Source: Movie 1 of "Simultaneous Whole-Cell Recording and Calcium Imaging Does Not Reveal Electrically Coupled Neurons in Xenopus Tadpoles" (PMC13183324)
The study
The authors work on stage 37/38 Xenopus laevis tadpoles, immobilised and dissected to expose hindbrain and spinal cord neurons. They test whether calcium put into one neuron through a whole-cell patch electrode, combined with calcium imaging, can be used to find neurons joined by gap junctions.

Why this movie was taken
It belongs to the first test of the loading method, on randomly chosen hindbrain and spinal neurons. Neurons carry the transgenic calcium sensor GCaMP6s (pan-neuronal line; brighter when calcium rises), so unpatched neighbours can also be visible. Imaging is epifluorescence under 480 nm light, shown in dark blue to white, where paler means brighter. Left panel: one neuron patched with intracellular solution containing 2 mM calcium. Right panel: another neuron, patched with 0 mM calcium solution. The patched cell and electrode are not marked in the frames seen. A printed clock runs from 3 s to 61 s; a label says membrane breakthrough (opening of the cell to the electrode) is at 15 s. Playback is 15x; "Play #1" suggests the clip may repeat. Scale bars 5 µm.

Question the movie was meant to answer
Does GCaMP6s fluorescence in the patched neuron change around membrane breakthrough, how, and does it depend on calcium in the electrode?

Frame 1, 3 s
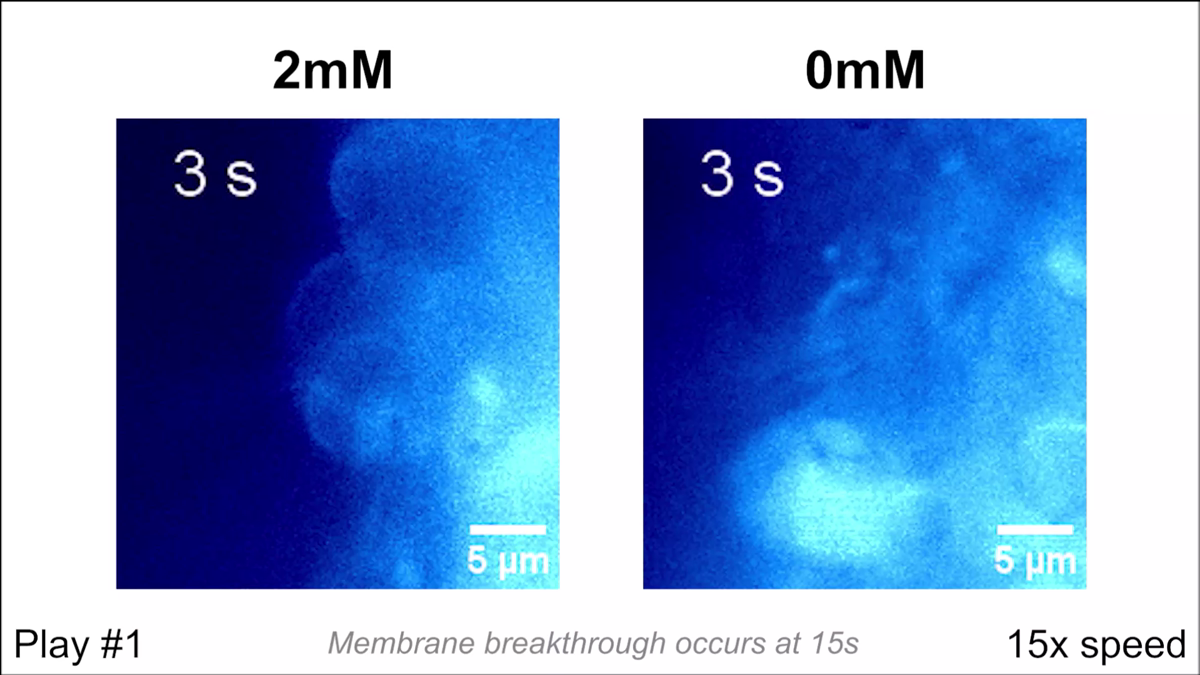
These are neuron cell bodies in the exposed hindbrain or spinal cord of a tadpole. At rest, neurons generally hold free cytosolic calcium near 100 nM, about ten thousand times below the outside level, because membrane pumps and exchangers expel it and the ER and mitochondria take it up. GCaMP6s reports departures from this: calcium-bound calmodulin in the sensor changes shape and brightens its fluorophore.

At 3 s, breakthrough is still 12 s away, so the patched membranes should still separate cytoplasm from electrode solution. Rupture will let the pipette's contents diffuse in. How much free calcium arrives depends on chelator: a usual tadpole pipette solution has 10 mM EGTA (PMC6401594), which would hold 2 mM calcium near resting level, so loading requires much less. The 0 mM neuron controls for rupture itself.

In each preparation, faint straight lines reach a soma margin from the cell-free side, probably the electrode. In the 2 mM preparation they meet a dim soma at the tissue edge, whose outline is indented there. In the 0 mM preparation they meet the large dim soma above the bright one, making it the likely patched cell. The bright soma may hold raised calcium, perhaps from dissection, or simply more sensor.

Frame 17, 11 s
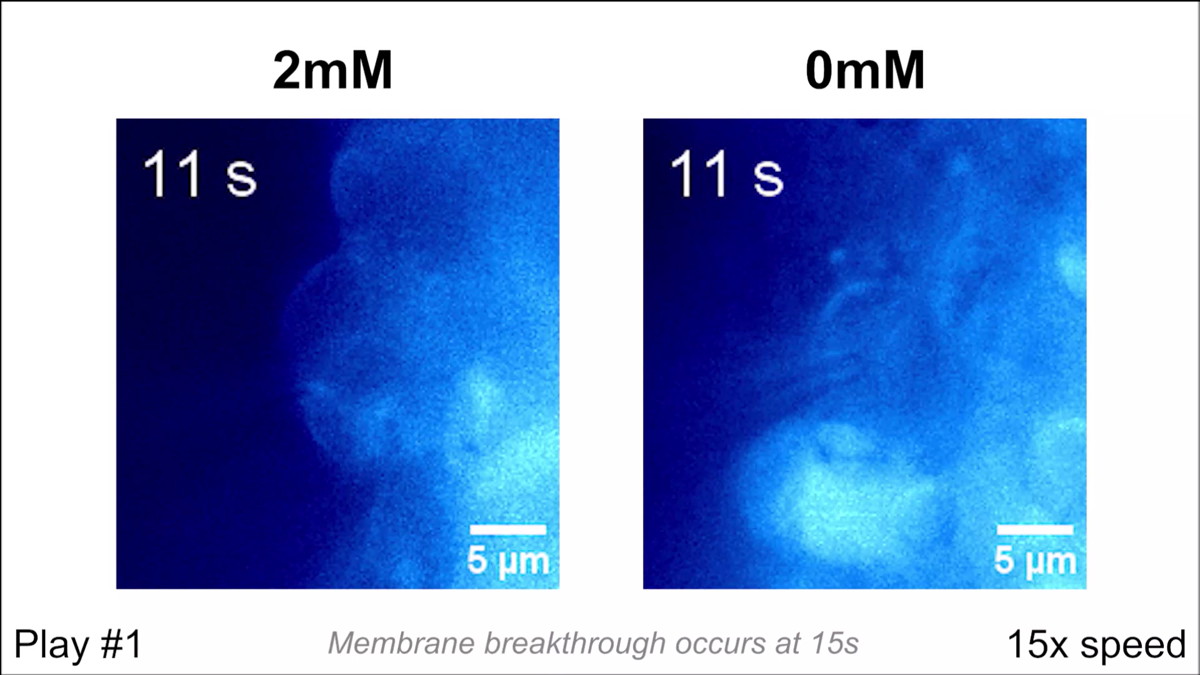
The neurons in both preparations hold a nearly steady calcium baseline through 11 s, still 4 s before breakthrough. No soma flashes, and no rise spreads between neighbours, so these frames give no sign of electrode calcium entering a cell, as expected while the membrane patch is intact.

The bright soma in the 0 mM preparation stays bright for the whole interval. In other neurons, GCaMP6s signals from a brief burst of spikes usually fade within a few seconds, so a single brief transient is now an unlikely explanation. Abundant sensor or sustained high calcium, perhaps from injury, both remain possible.

The brightest areas of both preparations look slightly dimmer. Because this is shared and gradual, mild bleaching or a small focus change is more likely than coordinated calcium removal; slight movement of cell outlines fits the latter. Any calcium response to breakthrough should therefore stand out against this flat or gently falling baseline.

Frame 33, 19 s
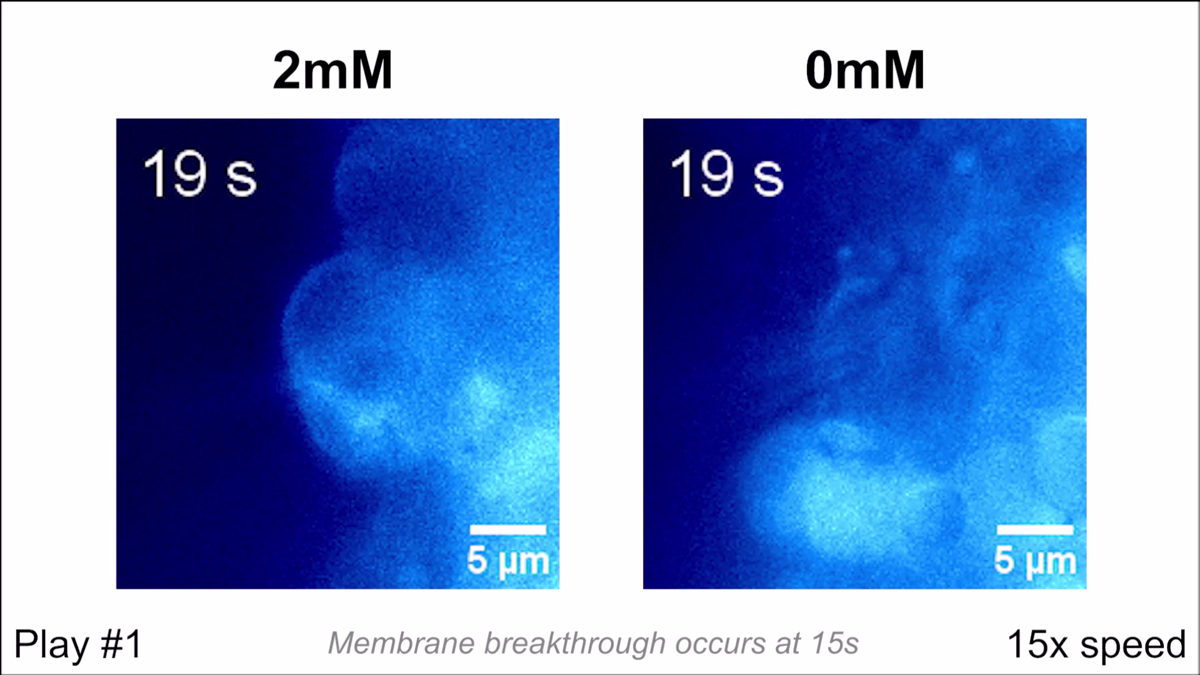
Calcium rises abruptly in the patched neuron of the 2 mM preparation, within about a second of breakthrough. GCaMP6s is still at baseline at 15 s. At 16 s it brightens most at one spot on the margin, where the probable electrode lines meet the cell, then by 17 s along the rim and a band of cytoplasm. Calcium therefore most likely enters at the tip. Its slow spread over several micrometres probably reflects buffered diffusion, since GCaMP6s itself responds in about 20 ms at 20 °C (PMC5138832).

The rounded interior stays dimmer, probably a nucleus with little sensor. The soma above shows no clear rise, but the deeper tissue brightens faintly at 16 s and fades again. That may be brief activity shared by many neurons, or a small focus step; if activity, spike-driven calcium entry could contribute to the patched cell's first rise too.

By 19 s the signal has lost roughly a quarter of its rise. Pumps, buffers and organelle uptake may be lowering calcium.

In the 0 mM preparation the probable patched soma shows no rise and keeps fading at its earlier rate, arguing against rupture alone as the trigger, though this is a single comparison.

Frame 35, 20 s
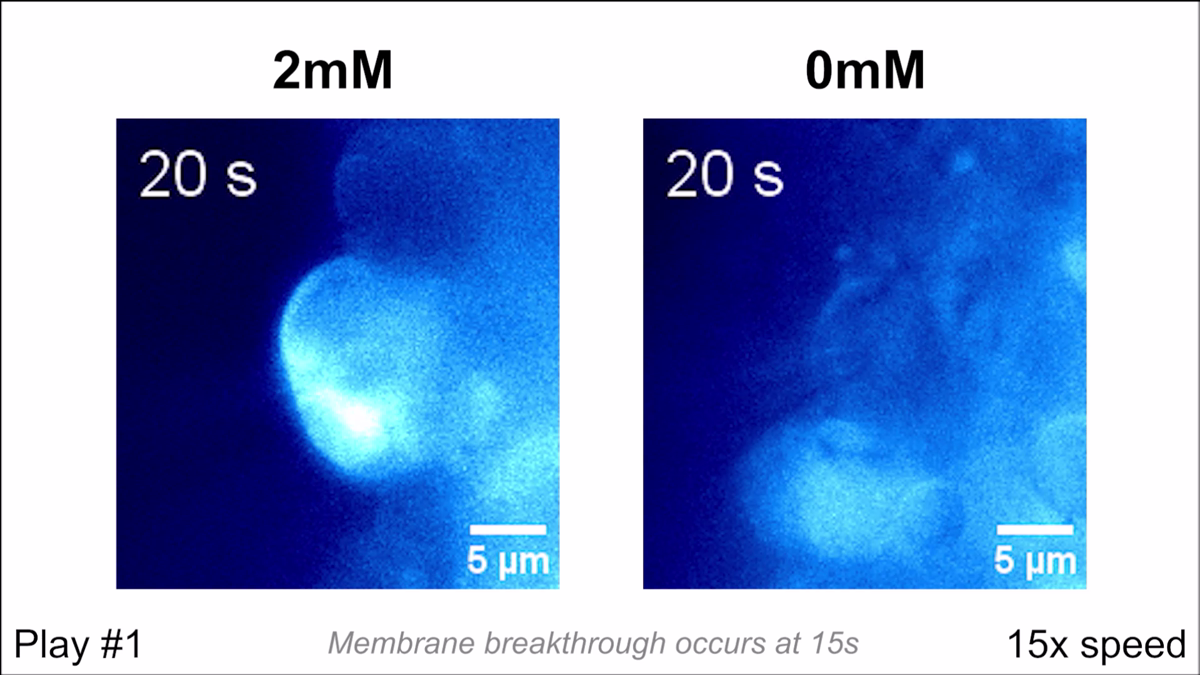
The neuron in the 2 mM preparation undergoes a second, much larger calcium rise, from its partly recovered level at 19 s to very bright GCaMP6s at 20 s. The cytoplasmic band and outer rim brighten most, while the rounded interior brightens less, perhaps mainly from cytoplasm above and below a nucleus. The two-step course suggests the first entry was limited or partly cleared. The electrode opening may then have widened or reopened, although voltage-gated calcium entry, ER release or bath calcium leaking through a damaged membrane could also contribute.

So much remaining GCaMP6s argues against sensor loss as the main cause of the earlier fall. The shared, continuous rim favours one soma, but two coupled or overlapping cells remain possible.

The separate soma above stays dim, so calcium spread to it is not detectable yet. The 0 mM preparation again shows no rise, strengthening the link to electrode calcium without identifying the route.

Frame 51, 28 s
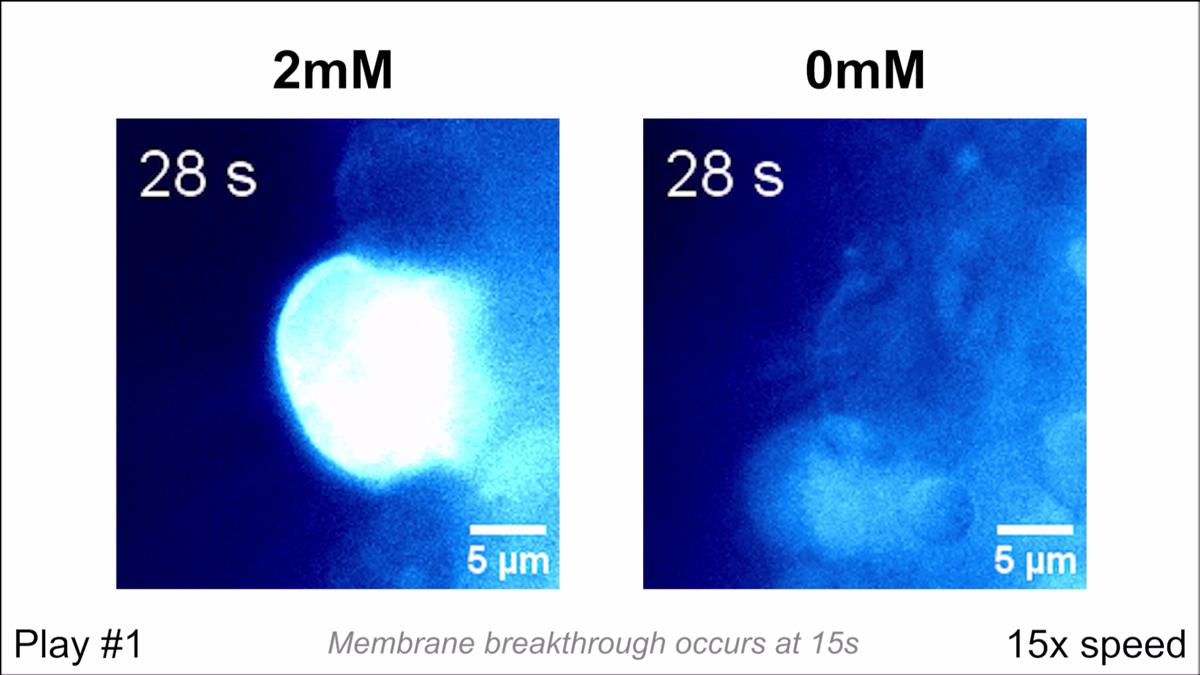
The calcium load now engulfs the whole soma in the 2 mM preparation and stays high, so entry is outpacing or at least matching pumps and organelle uptake, unlike after the first rise. Loading runs from the electrode side inward: the outer cytoplasm is near its plateau by 22 s, while the deeper end follows about a second later, and the signal is nearly flat from 24 to 28 s. Since GCaMP6s saturates at roughly micromolar calcium and the display is also clipped, calcium could still be climbing unseen.

The rounded interior reaches the plateau late, which fits a nucleus with little sensor beneath lit cytoplasm. The parts above and below it fill almost together across a body about 14 by 15 µm, further favouring one soma.

The soma above brightens only faintly, like other tissue around, so it shows no convincing coupling. Tissue next to the deep end brightens clearly, in step with that end and less with distance. Scattered light or an out-of-focus part of the same cell explains this well, although calcium passing to a touching neighbour cannot be excluded.

The 0 mM preparation still only dims slightly, so a sustained rise accompanies calcium in the electrode, not rupture alone.

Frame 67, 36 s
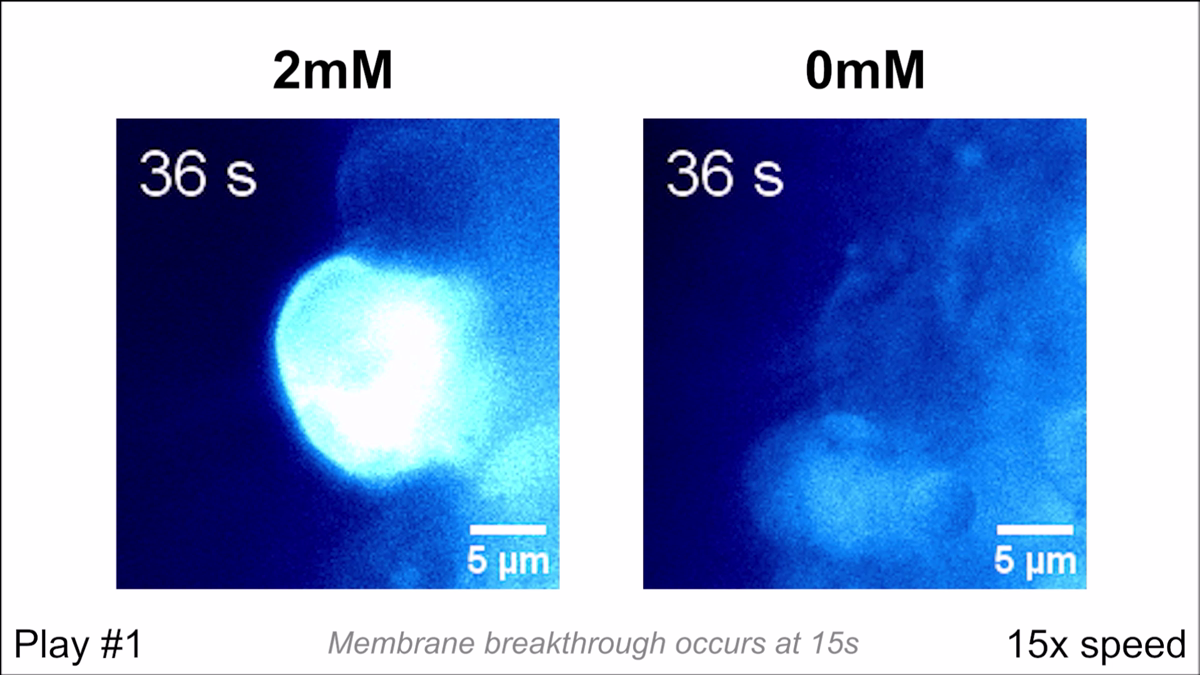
The neuron loaded with 2 mM calcium stays heavily loaded 21 s after breakthrough, but its GCaMP6s signal has passed its peak. It drops fairly quickly until about 32 s, then almost levels off to 36 s. Bleaching alone should be smoother, so the cell may have lowered its calcium to a new balance between electrode supply and removal, with sensor becoming less saturated. A small focus change could also contribute, since surrounding tissue dims a little in the same seconds. The rounded interior dims a little more clearly, again suggesting a nucleus.

At 35 s the deeper tissue of this preparation brightens faintly and broadly within one second, then starts to fade, while the loaded soma does not. Light spilling from the soma cannot cause this. Brief activity shared by many deeper neurons is possible, as is a focus or tissue shift. It comes 15 s after the main load, so it is not good evidence for spread through gap junctions. The soma above remains dim.

In the 0 mM preparation, the probable patched soma, the bright soma and surrounding tissue keep fading together, which favours bleaching or drift; sensor washout could add to it in the patched soma.

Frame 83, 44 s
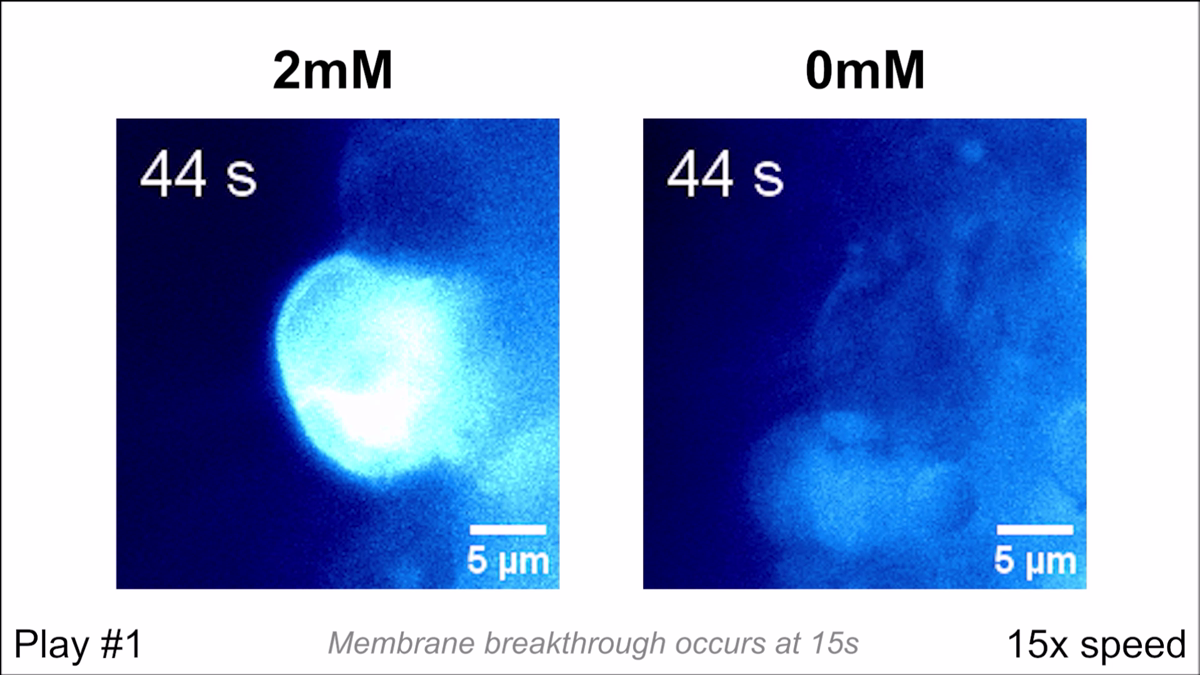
The neuron loaded with 2 mM calcium is still strongly loaded 29 s after breakthrough, and its GCaMP6s signal keeps sliding down smoothly, with no new surge or sudden clearance. The brightest zone shrinks from the soma's deeper side toward the lower cytoplasmic band, while the outer rim stays lit. If the sensor is still near saturation, this fade would mainly reflect bleaching or sensor loss rather than restored calcium. Proteins of this size usually take minutes to wash into a pipette, so bleaching or a modest calcium fall probably contributes more. The soma keeps its size and smooth outline, so the load has not caused obvious swelling or lysis.

The soma above stays dim, and the deeper neighbour shows no rise, so there is still no detectable spread.

The 0 mM preparation again shows no calcium rise. Its bright soma fades slightly as some outlines sharpen, so focus drift probably contributes there.

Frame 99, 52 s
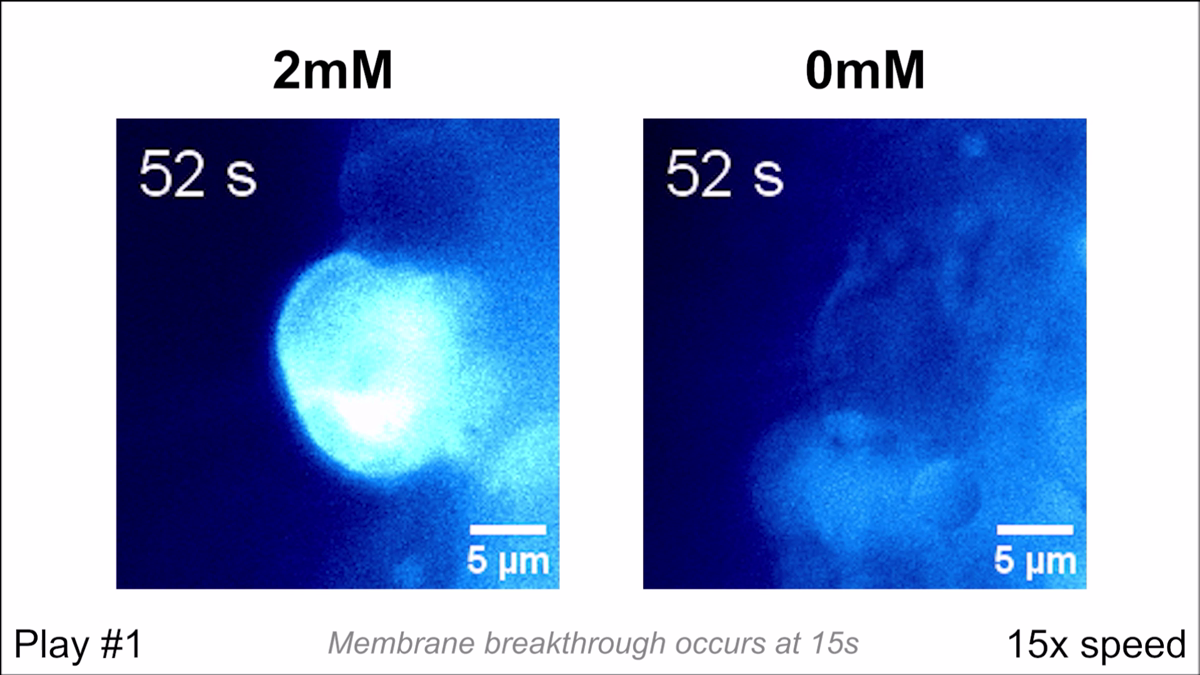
The neuron loaded with 2 mM calcium still holds a high calcium load 37 s after breakthrough, and its GCaMP6s signal continues its slow decline. The brightest cytoplasm shrinks to a patch in the lower band, and the deeper side dims, but the outer rim stays lit and the soma keeps its shape. There is no abrupt clearance. Continued supply from the electrode probably still offsets much of the work of pumps and organelle uptake, although a slow fade could combine bleaching with partial recovery.

The deeper tissue ends the interval about as bright as it began, while the loaded soma has dimmed. That gives no support for calcium accumulating in neighbours, and it suggests that bleaching shared across the tissue is not the whole cause of the soma's decline. Calcium-bound sensor absorbs more light, however, so it may bleach faster. The soma above stays dim.

In the 0 mM preparation, no soma brightens. The lower soma fades a little, while the large dim soma above it, probably the patched one, keeps a faint rim and dark interior. It shows no delayed calcium rise, so the contrast between solutions persists.

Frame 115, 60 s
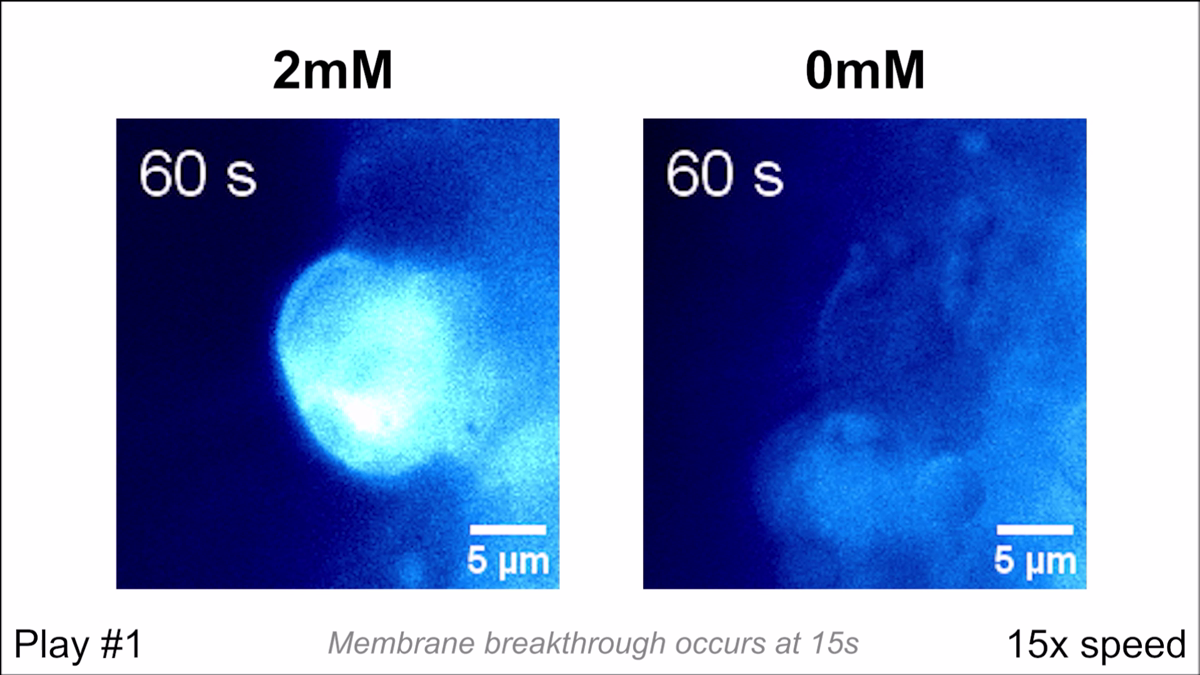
The neuron loaded with 2 mM calcium stays in a raised-calcium state 45 s after breakthrough, with no new surge or abrupt clearance. Its GCaMP6s signal slides down a little further as the brightest lower cytoplasm shrinks, but the soma remains far brighter than before breakthrough and keeps its smooth outline.

The soma above stays dim, and the deeper neighbours show no lasting rise. They may not be coupled, or any calcium crossing could be buffered below detection. High calcium can also close gap junctions: many respond to high nanomolar or low micromolar levels (PMC11432632), whereas the neuronal connexin Cx35 needs more extreme calcium (PMC7504508), which this load might reach. Coupling can also lie outside the frame, since between the tadpole's excitatory descending hindbrain neurons it is thought to be mainly between axons (PMC4425518).

The 0 mM preparation still shows no calcium rise, only slight fading and softening of the lower soma, probably from bleaching and focus drift. In this single pair, sustained loading therefore accompanies calcium in the electrode, although secondary entry or ER release could still contribute.

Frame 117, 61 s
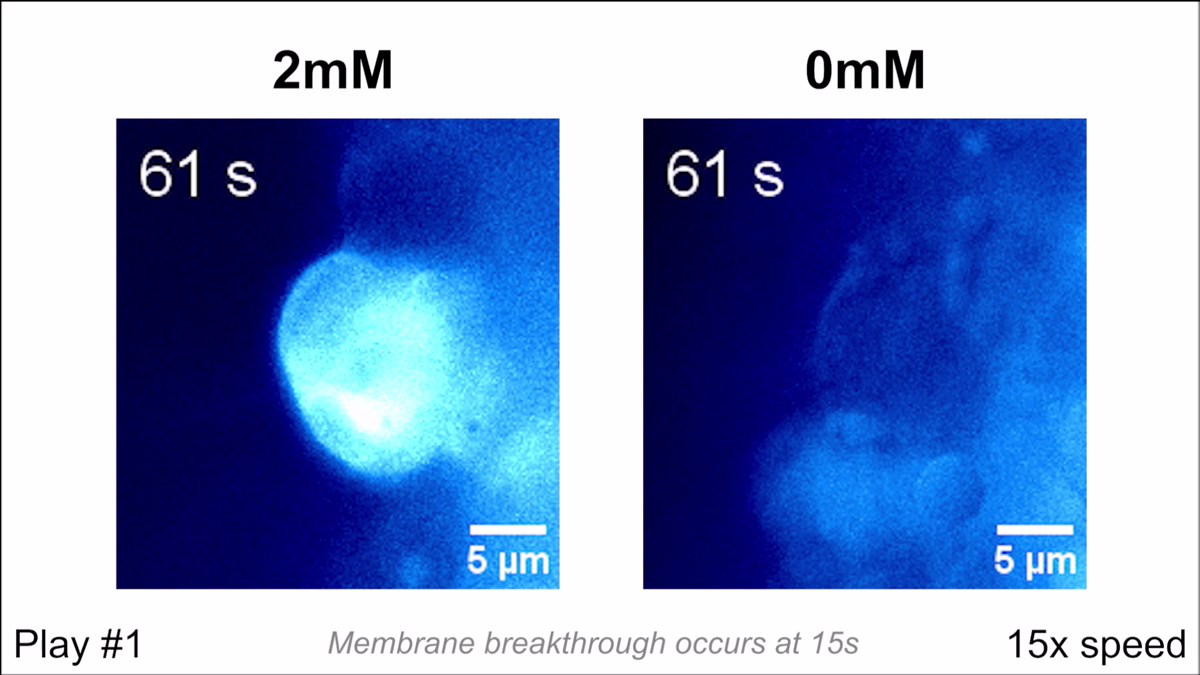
The neuron loaded with 2 mM calcium does not change detectably between 60 and 61 s. Its GCaMP6s signal stays high through the cytoplasm and rim 46 s after breakthrough, so the clip ends with the raised-calcium state unresolved. One second is too short to separate slow bleaching from slow calcium removal, and this adds nothing to the choice between them.

The soma above stays dim, the deeper neighbours show no new rise, and no neuron in the 0 mM preparation brightens, including the large dim soma that the probable electrode lines reach. Across the movie, the 2 mM neuron therefore goes from a quiet baseline through a partial, then a sustained rise, while the 0 mM preparation never responds. That supports electrode calcium as the source, although with one cell per solution and no report of access resistance, unequal access or injury could still contribute.

